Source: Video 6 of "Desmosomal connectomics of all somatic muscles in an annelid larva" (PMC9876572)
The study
The authors use whole-body serial electron microscopy of a 3-day-old larva of the marine annelid Platynereis dumerilii to map all muscle cells and the desmosomes attaching them to other cells and structures. They also image live larvae. The trunk segments bear paired appendages (parapodia), each with a ventral and a dorsal lobe; each lobe holds one internal chitin rod (acicula) and a bundle of bristles (chaetae).

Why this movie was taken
To view muscle activity and body movement together in live larvae that are not crawling, held between slide and coverslip. Larvae express the calcium sensor GCaMP6s ubiquitously (zygotes injected with mRNA; brighter when calcium rises). Confocal imaging, 40x water-immersion objective. Three panels: left, GCaMP6s (grey); middle, transmitted light (DIC); right, overlay with GCaMP6s in cyan. The file seems to join several clips; a printed label gives the authors' name for the muscle group (first: MUSac_neuPV, posterior ventral neuropodial acicular muscle; last: "various"). Larval age, frame interval and scale bar length are not stated for this movie.

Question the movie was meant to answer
When and where does the calcium signal change in the muscles, and what, if anything, do the parapodia and aciculae do at those times?

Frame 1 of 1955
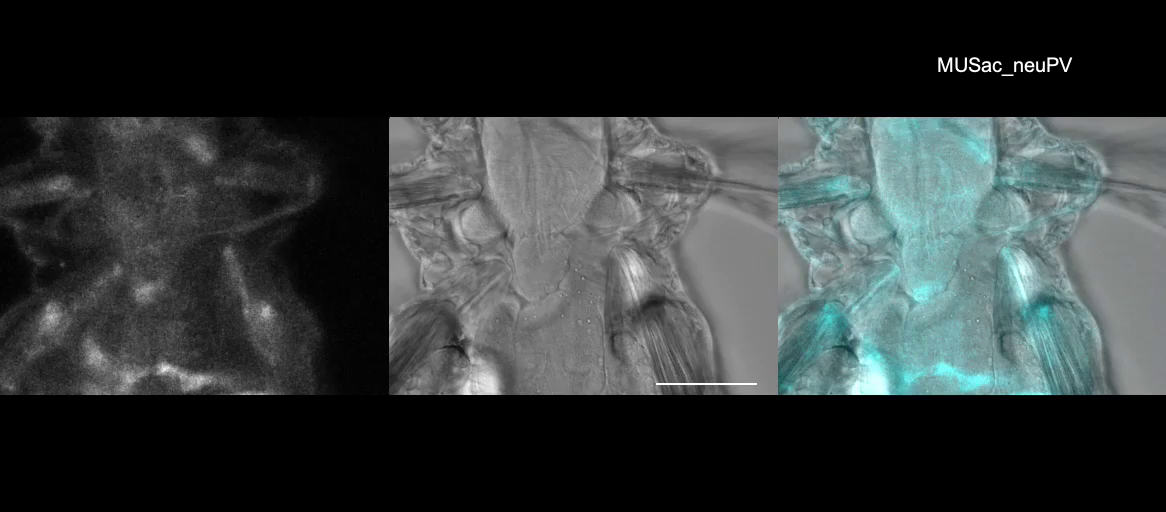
The parapodia of this larva work as jointed levers built into a soft body. A stiff chitin acicula runs inside each lobe, and acicular muscles pull on it through desmosomes with the follicle cells that wrap it, so that, as the connectome indicates, several muscles converge on one rod and their combination can set its direction. In muscle generally, excitation raises cytosolic calcium, which lets myosin pull on actin; GCaMP6s reports that rise, though it lags and outlasts the fastest events. Because every tissue carries the sensor, the test is whether a particular fibre brightens as its parapodium or acicula moves. Slide and coverslip prevent crawling, so any movement is made against confinement.

The trunk now shows modest, uneven signal that cannot yet be called activity. One parapodium points outward with its chaetae spread beyond the body, while the next one back on the same side is angled tailward with its chaetae bundled. A thin, faintly fluorescent strand runs obliquely from near the trunk midline to the outer parapodium's tip, probably a muscle and possibly the labelled MUSac_neuPV. Brighter streaks lie along the chaetal sacs and across the trunk behind; these may reflect resting calcium, uneven sensor expression, or chitin autofluorescence, which only changes over time can separate.

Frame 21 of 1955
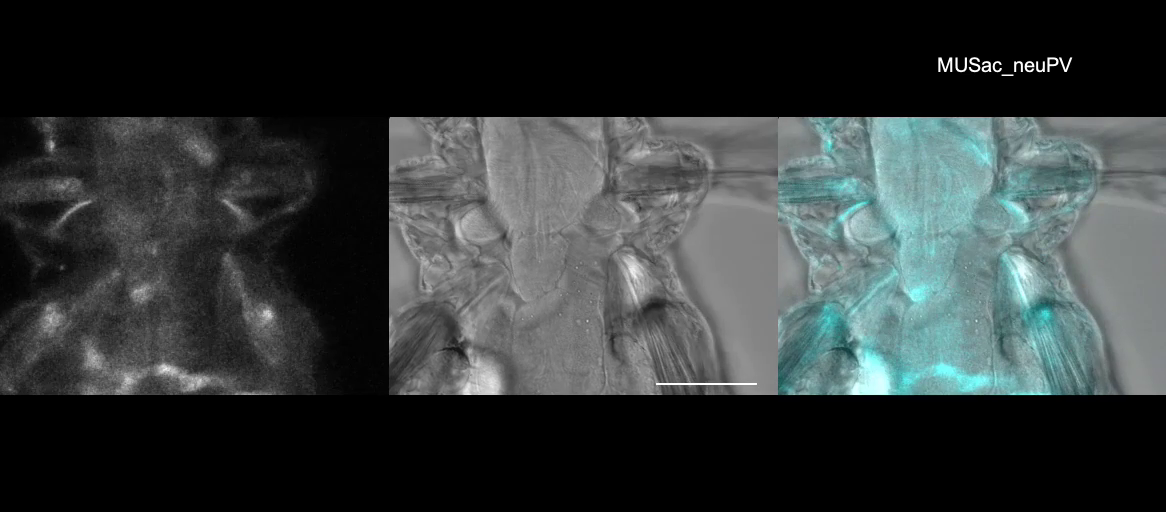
A matched pair of thin muscles has just become active, one on each side, at the bases of the more anterior parapodia in view. GCaMP6s rises sharply along each, running from near the inner end of the chaetal sac backward and outward over a rounded structure. Neither fibre stood out earlier, so this is probably a real calcium rise, and its near-simultaneous appearance suggests shared motor drive, though synapses are not visible.

Over the same interval, both parapodia swing so that their outer ends move headward: the chaetal bundles go from slightly tailward to nearly straight out. If the fibres attach to the acicula's inner end, shortening would pull that end tailward and tip the outer end forward, as a lever would. The sampling cannot show which came first.

These paired fibres now fit MUSac_neuPV better than the oblique strand I suggested, whose inner part has faded. The next parapodia back barely move, and their streaks stay steady, consistent with baseline signal.

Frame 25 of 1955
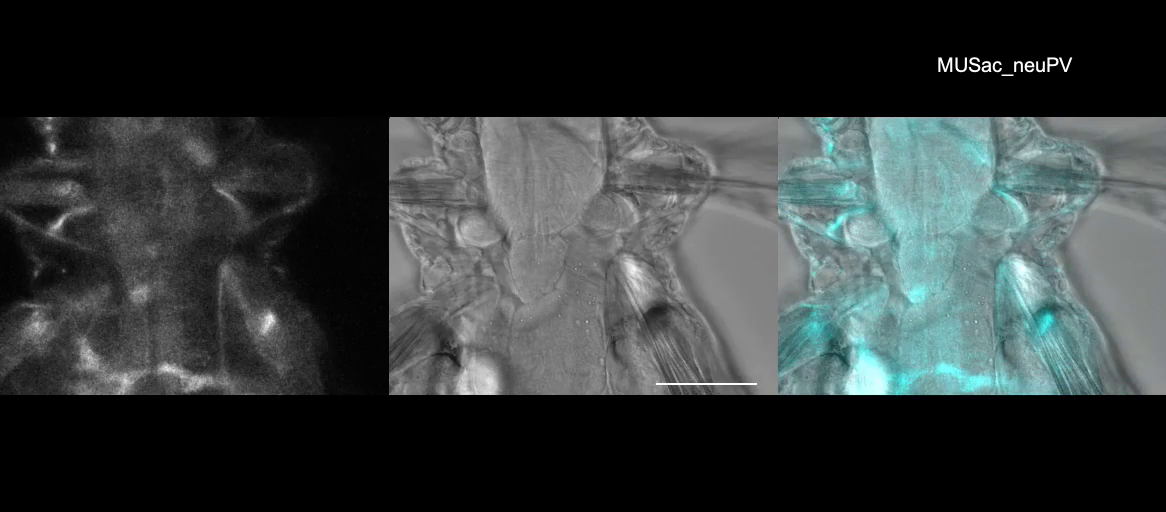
The paired anterior fibres, probably MUSac_neuPV, now diverge. One keeps strong GCaMP6s signal and becomes thicker and kinked, suggesting sustained contraction, and its parapodium tips a little further headward, by roughly 8°. Its partner dims only slightly but lengthens, its inner end moves headward, and the chaetae on that side swing back tailward by about 11°, most of the way they had come. That lobe therefore reverses before its calcium signal has fallen much. The sensor may be outlasting force, which fits the proposed lever with a weakening pull, or an opposing muscle could be overcoming a pull that continues.

Activity also seems to spread to other fibres. On the still-bright side, a thin oblique strand now runs from the outer parapodium into the trunk, crossing the outer end of the bright fibre. On the other side, a fine fibre extends straight back from the inner end of the next chaetal sac. Both probably mark recruited muscles, but tissue shifting through the focal plane could also reveal them.

The next parapodia are no longer still: one sac's inner end blurs and its rod-like outline fades, suggesting movement out of focus.

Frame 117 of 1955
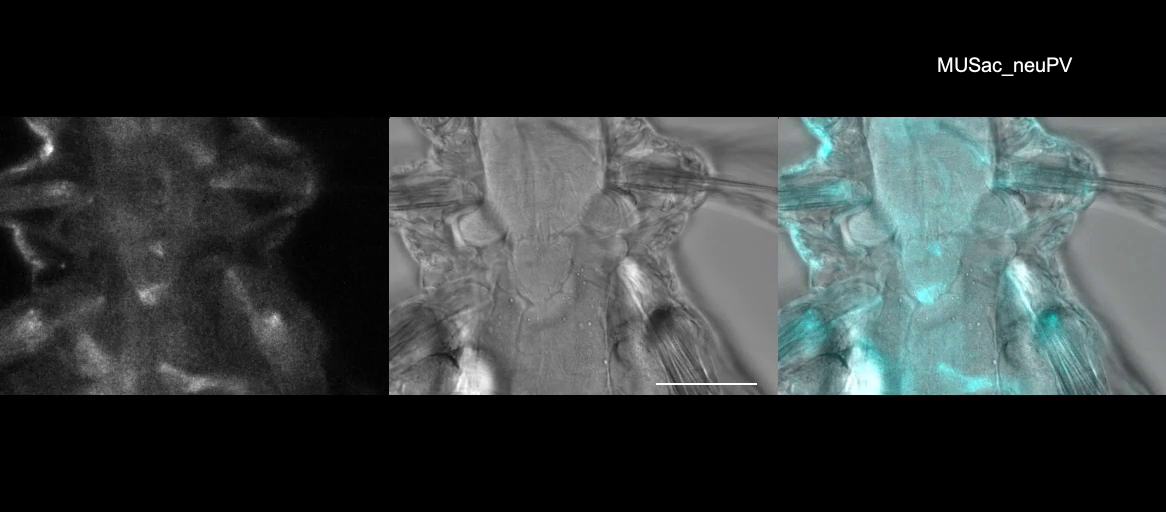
The muscles switch off and the parapodia settle back. The kinked fibre, probably MUSac_neuPV, loses most of its GCaMP6s signal soon after the last note and then blends into background; its partner, the newly recruited oblique strand and the straight fibre further back fade just as early. The rounded structures beside the anterior pair stay recognisable, so falling calcium explains this better than focal drift alone. That supports real recruitment of those extra fibres, whereas the chaetal sacs stay bright throughout, as expected of baseline signal.

Both parapodia return tailward, but on different schedules. Where contraction had lasted longer, the outer end tips back quickly as the fibre dims, then eases a few degrees more and stops about halfway to its starting angle. The opposite lobe holds still after its fibre is dark and only later tips back about 6°, to roughly where it began. These returns fit the lever idea: once the pull ends, elastic tissue could swing the rod back. The delay on one side suggests that residual force, tissue creep or an antagonist outside this plane also matters.

The body edge beside the longer-contracting lobe gradually brightens in the second half of the interval, and a midline spot, possibly the gut's tapered end, also sharpens. Both outlines shift too, so tissue entering focus is as likely as activity.

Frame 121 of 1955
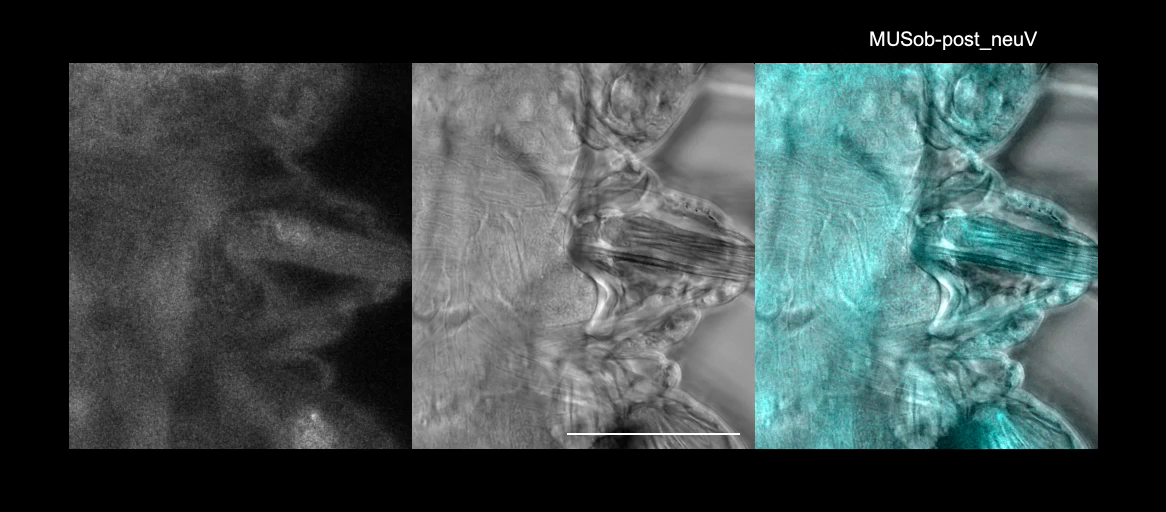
The oblique muscles at this parapodium appear to be at rest. This is a new clip, possibly of another larva or segment, so differences from the last view are not responses; it sets a baseline for MUSob-post_neuV, by its name a posterior ventral oblique muscle of the neuropodium.

The chaetal sac points outward and slightly tailward, its chaetae tightly bundled. Behind it, a faint band runs from the trunk, past the rounded structure at the parapodium's base, outward along the rear wall of the lobe. This is a candidate for the labelled muscle, but its GCaMP6s signal barely exceeds that of nearby tissue. The sac is brighter, as in the first clip, where it stayed bright without activity.

A muscle on that course should pull the rear wall inward and tailward when it shortens, rather than levering the acicula's inner end. The oblique strand recruited in the first clip took a similar course and may be a related muscle.

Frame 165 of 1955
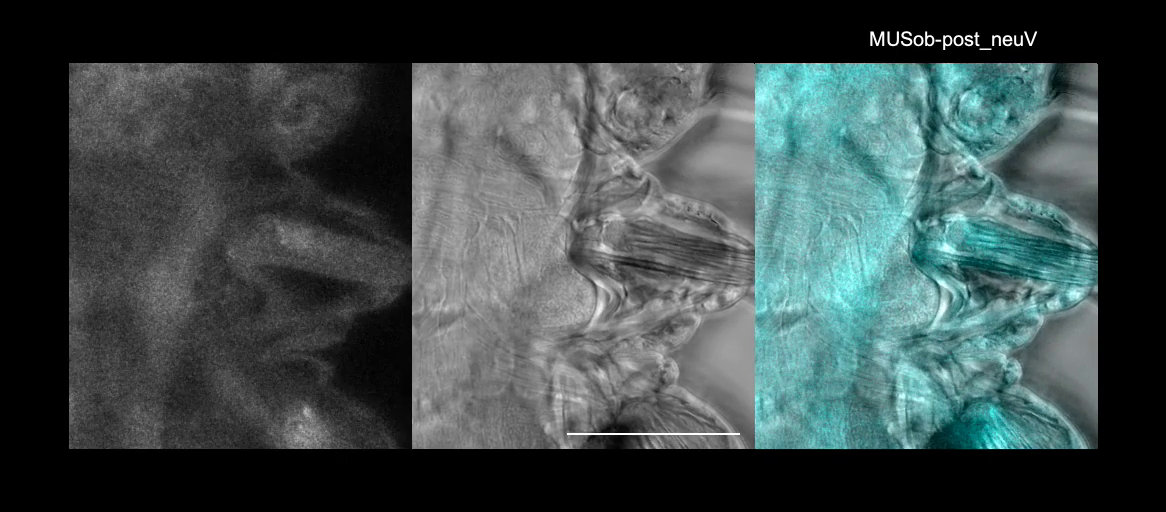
The oblique muscle still shows no clear activation. The candidate band along the rear wall of the lobe stays about as dim as its surroundings, and the chaetal sac keeps its angle and tightly bundled chaetae, so the parapodium is essentially at rest.

The modest change is in the trunk flank: a broad band running along the body axis, just inside the parapodium's base, gradually gains GCaMP6s signal and stands out better from neighbouring tissue. It lies where a longitudinal muscle could run, so slight calcium entry or release there is possible. However, the rise is small and diffuse, with no matching shortening of the trunk. The pale fold behind the sac bends only slightly more, so a small shift of tissue through the focal plane could explain both changes. Neither identifies MUSob-post_neuV as active.

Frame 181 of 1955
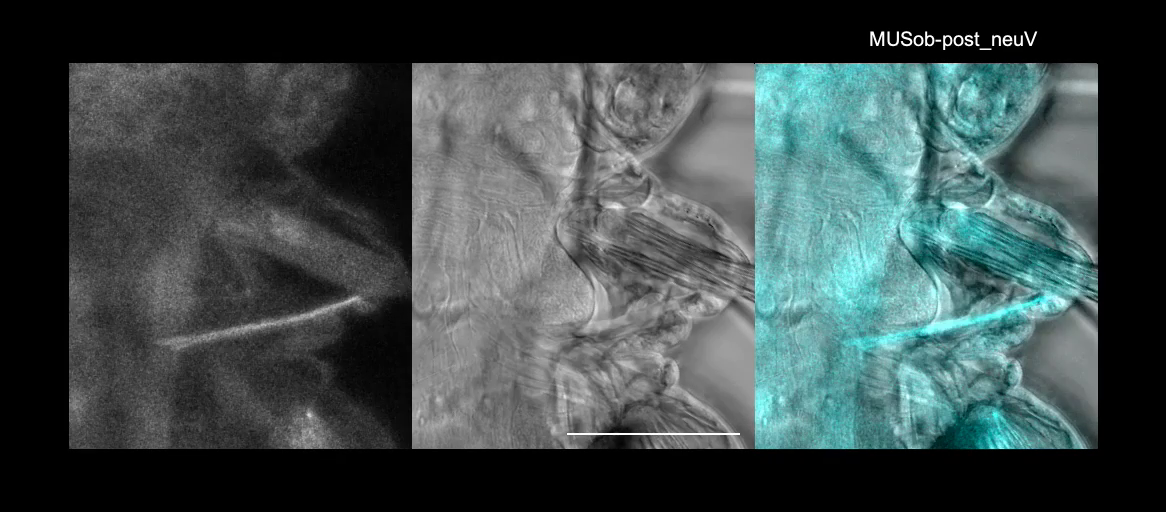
The posterior oblique muscle, MUSob-post_neuV by its label and course, now fires, and its parapodium makes a tailward stroke. GCaMP6s rises along a thin fibre from the trunk to the lobe's outer rear wall, on the path of the earlier candidate band. As it lights up, the chaetal sac swings rapidly: the outer end and chaetae sweep tailward while the lobe draws inward, fitting a pull on its outer part.

The sac then swings partly back and the fibre lengthens, yet its signal stays strong. Calcium may be outlasting peak force, or the sensor may be decaying slowly; the fibre could also be yielding to an opposing pull.

I underestimated its leverage: the sac's inner end tips headward too. The pale fold behind that end, kinked at rest, is drawn straight without clearly brightening. It follows MUSac_neuPV's course in the first clip, so it may be that antagonist, passively stretched. The trunk-flank signal also rises briefly, but tissue displacement could explain that.

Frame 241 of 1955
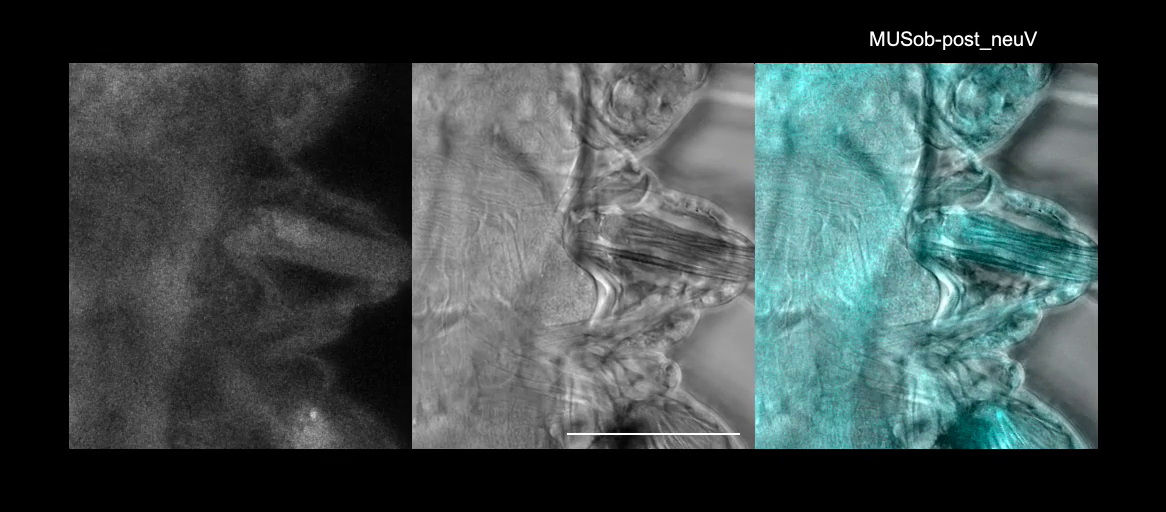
MUSob-post_neuV relaxes and its parapodium recovers from the tailward stroke. The fibre loses most of its GCaMP6s signal early in the interval, then fades into the dim band along the lobe's rear wall, so cytosolic calcium has probably been cleared, largely by pumping back into internal stores. The chaetal sac recovers in two phases: a quick swing headward of its outer end as the signal drops, then slow settling after the fibre is dark, with its inner end easing tailward and outward.

The pale fold behind that inner end buckles again as the sac returns, without clearly brightening. A slack strand cannot pull, so if it is the MUSac_neuPV antagonist, it is probably not driving the recovery. Elastic recoil of the body wall and stretched tissue, perhaps with internal fluid pressure, explains the return more simply, although an active muscle outside this plane cannot be excluded. The trunk-flank band dims only slightly and still gives no clear sign of activity.

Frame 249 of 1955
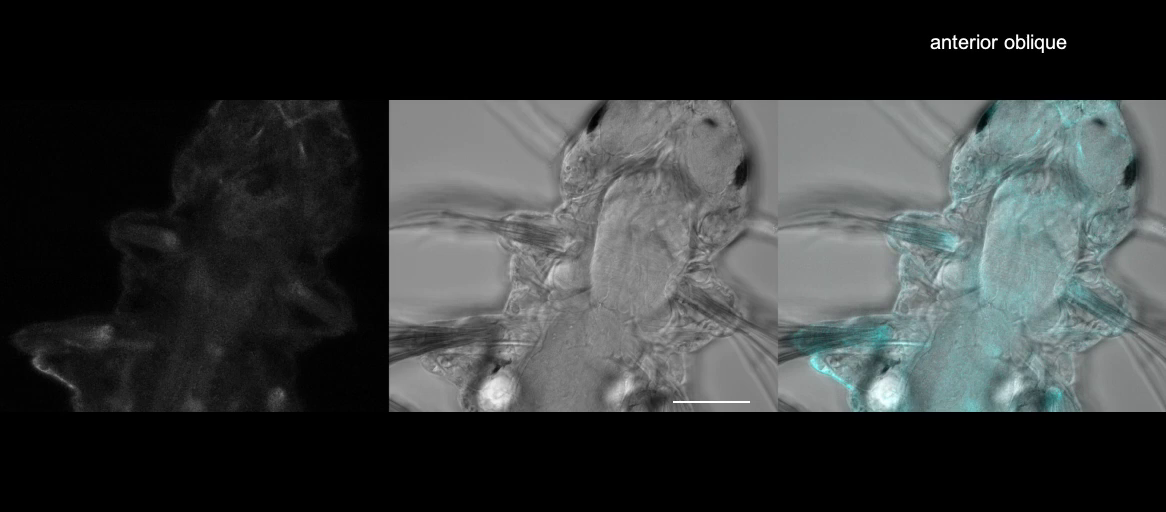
The anterior oblique muscles appear to be at or near rest as a new clip begins, so differences from the last view are not responses. By name, and by contrast with the posterior oblique, they should run from the trunk to the front of each parapodial base and pull the lobe headward. That is the prediction to test.

The wider view takes in the head with its pigmented eyes, a large smooth oval behind it, probably the foregut, and the foremost parapodia. The front pair is held unequally: relative to the slanted body axis, one chaetal sac points straight out while its partner angles tailward. This could reflect unequal muscle tone, or simply posture under the coverslip.

No fibre stands out along the front of these lobes. GCaMP6s is brighter in the chaetal sacs, thin head streaks and the rear edge of one second parapodium, from whose sac a faint strand runs inward. Only changes over time will show which, if any, are active.

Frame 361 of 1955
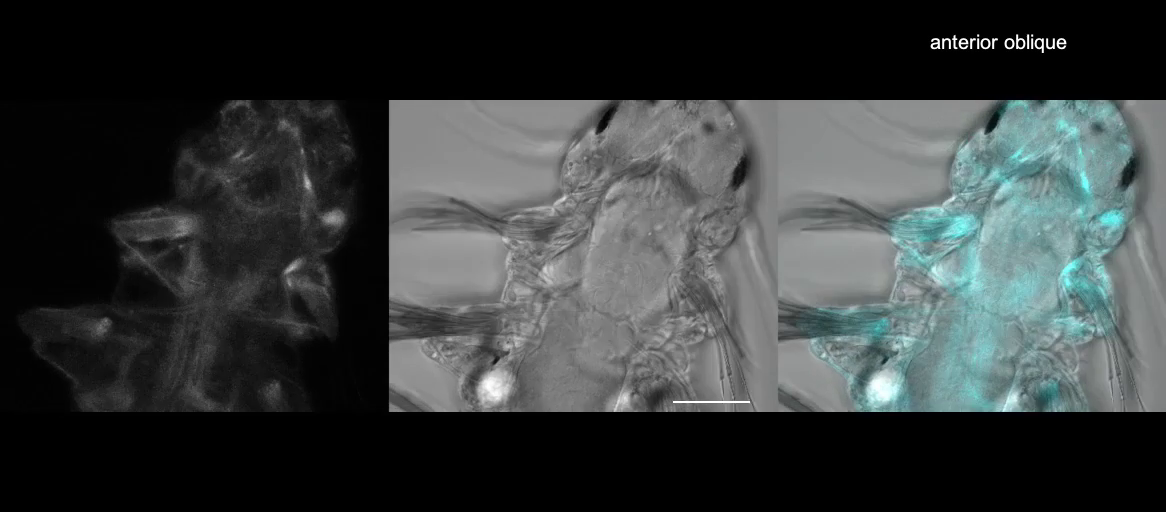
The larva breaks its rest with a sudden, bilateral motor burst: both front parapodia stroke headward, then return tailward differently on the two sides. GCaMP6s lights fibres from the trunk to the front of both front parapodial bases within the same image, thick and bright on one side and weaker on the other, as the chaetae swing toward the head. This fits the predicted anterior obliques.

These muscles do not act alone. A short patch brightens behind each chaetal sac's inner end, roughly where MUSac_neuPV lay, so a pull on that end may assist. In the second segment, thin fibres from the midline to the front of both parapodia light too, probably serial anterior obliques, although those lobes move much less. A thick midline strand, perhaps the axochord, a midline muscle of annelids (PMC5054868), and several head muscles also brighten, and the head bends briefly to one side. Such broad recruitment resembles the startle response, in which longitudinal, oblique, axochord and parapodial muscles contract (PMC6294549), but no stimulus is shown here.

Now the anterior oblique signal has faded. One parapodium again points almost straight out, with a thin strand behind it on a posterior oblique course; its partner lies swept along the flank, still bright around its sac. A posterior oblique may power the return, but the sampling cannot separate that from recoil.

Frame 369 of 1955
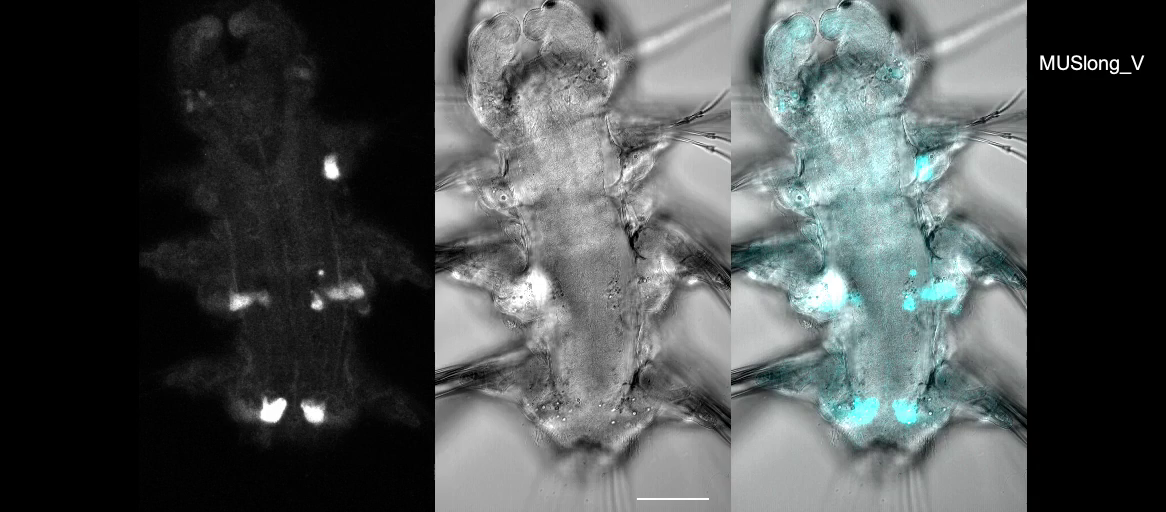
The ventral longitudinal muscles, MUSlong_V by the label, appear to be near rest as a new clip opens, so differences from the last view are not responses. Running along the body, these muscles should act on the trunk itself: shortening on both sides would draw the segments together, while shortening on one side would bend the body that way. Here the trunk is long and nearly straight, with three pairs of parapodia held out, the rear two pairs angled tailward.

Thin, dim lines run lengthwise on both sides of the midline and nearer the flanks. They are candidates for longitudinal muscle, although the inner ones could belong to the nerve cord.

The strongest signal lies instead in compact patches: paired ones beside the second parapodia and at the tail end, and one behind a front parapodium. Their shape suggests ciliary-band cells or glands rather than muscle, so their brightness says little about contraction; whether it reflects high calcium or autofluorescence is unclear.

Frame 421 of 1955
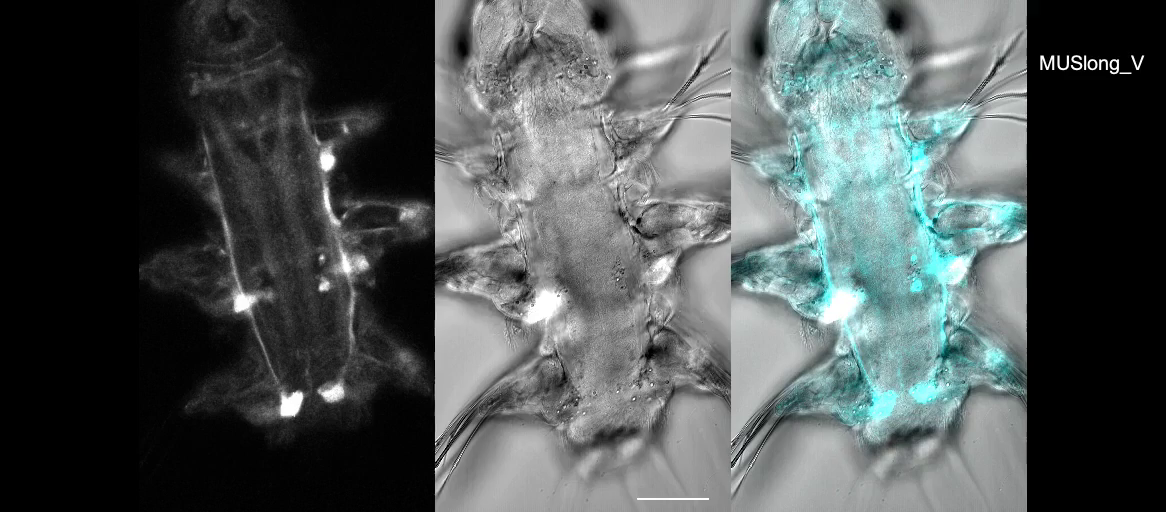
The ventral longitudinal muscles now fire, first on one flank and then on both, bending the trunk. GCaMP6s rises along a thin fibre running the trunk's length, and the tail swings toward that flank, with its compact patch drawn headward relative to the other side's. The opposite fibre then brightens as the first dims, and the tail swings back. The first fibre soon recovers its signal and the tail returns to its side, fitting alternating unilateral shortening.

Both fibres are now bright, but the segments draw together only slightly, so opposing tension, weak force or confinement may limit shortening. The parapodia join in: chaetae sweep tailward during the bending, then the second parapodium on the first-active side swings straight out with its margins lit. This suggests coordinated, crawling-like drive.

The outer lines, not the inner ones, are thus the best MUSlong_V candidates. A transverse band behind the head also appears, though the head has tilted through focus. The compact patches stay bright throughout, supporting a non-muscle origin.

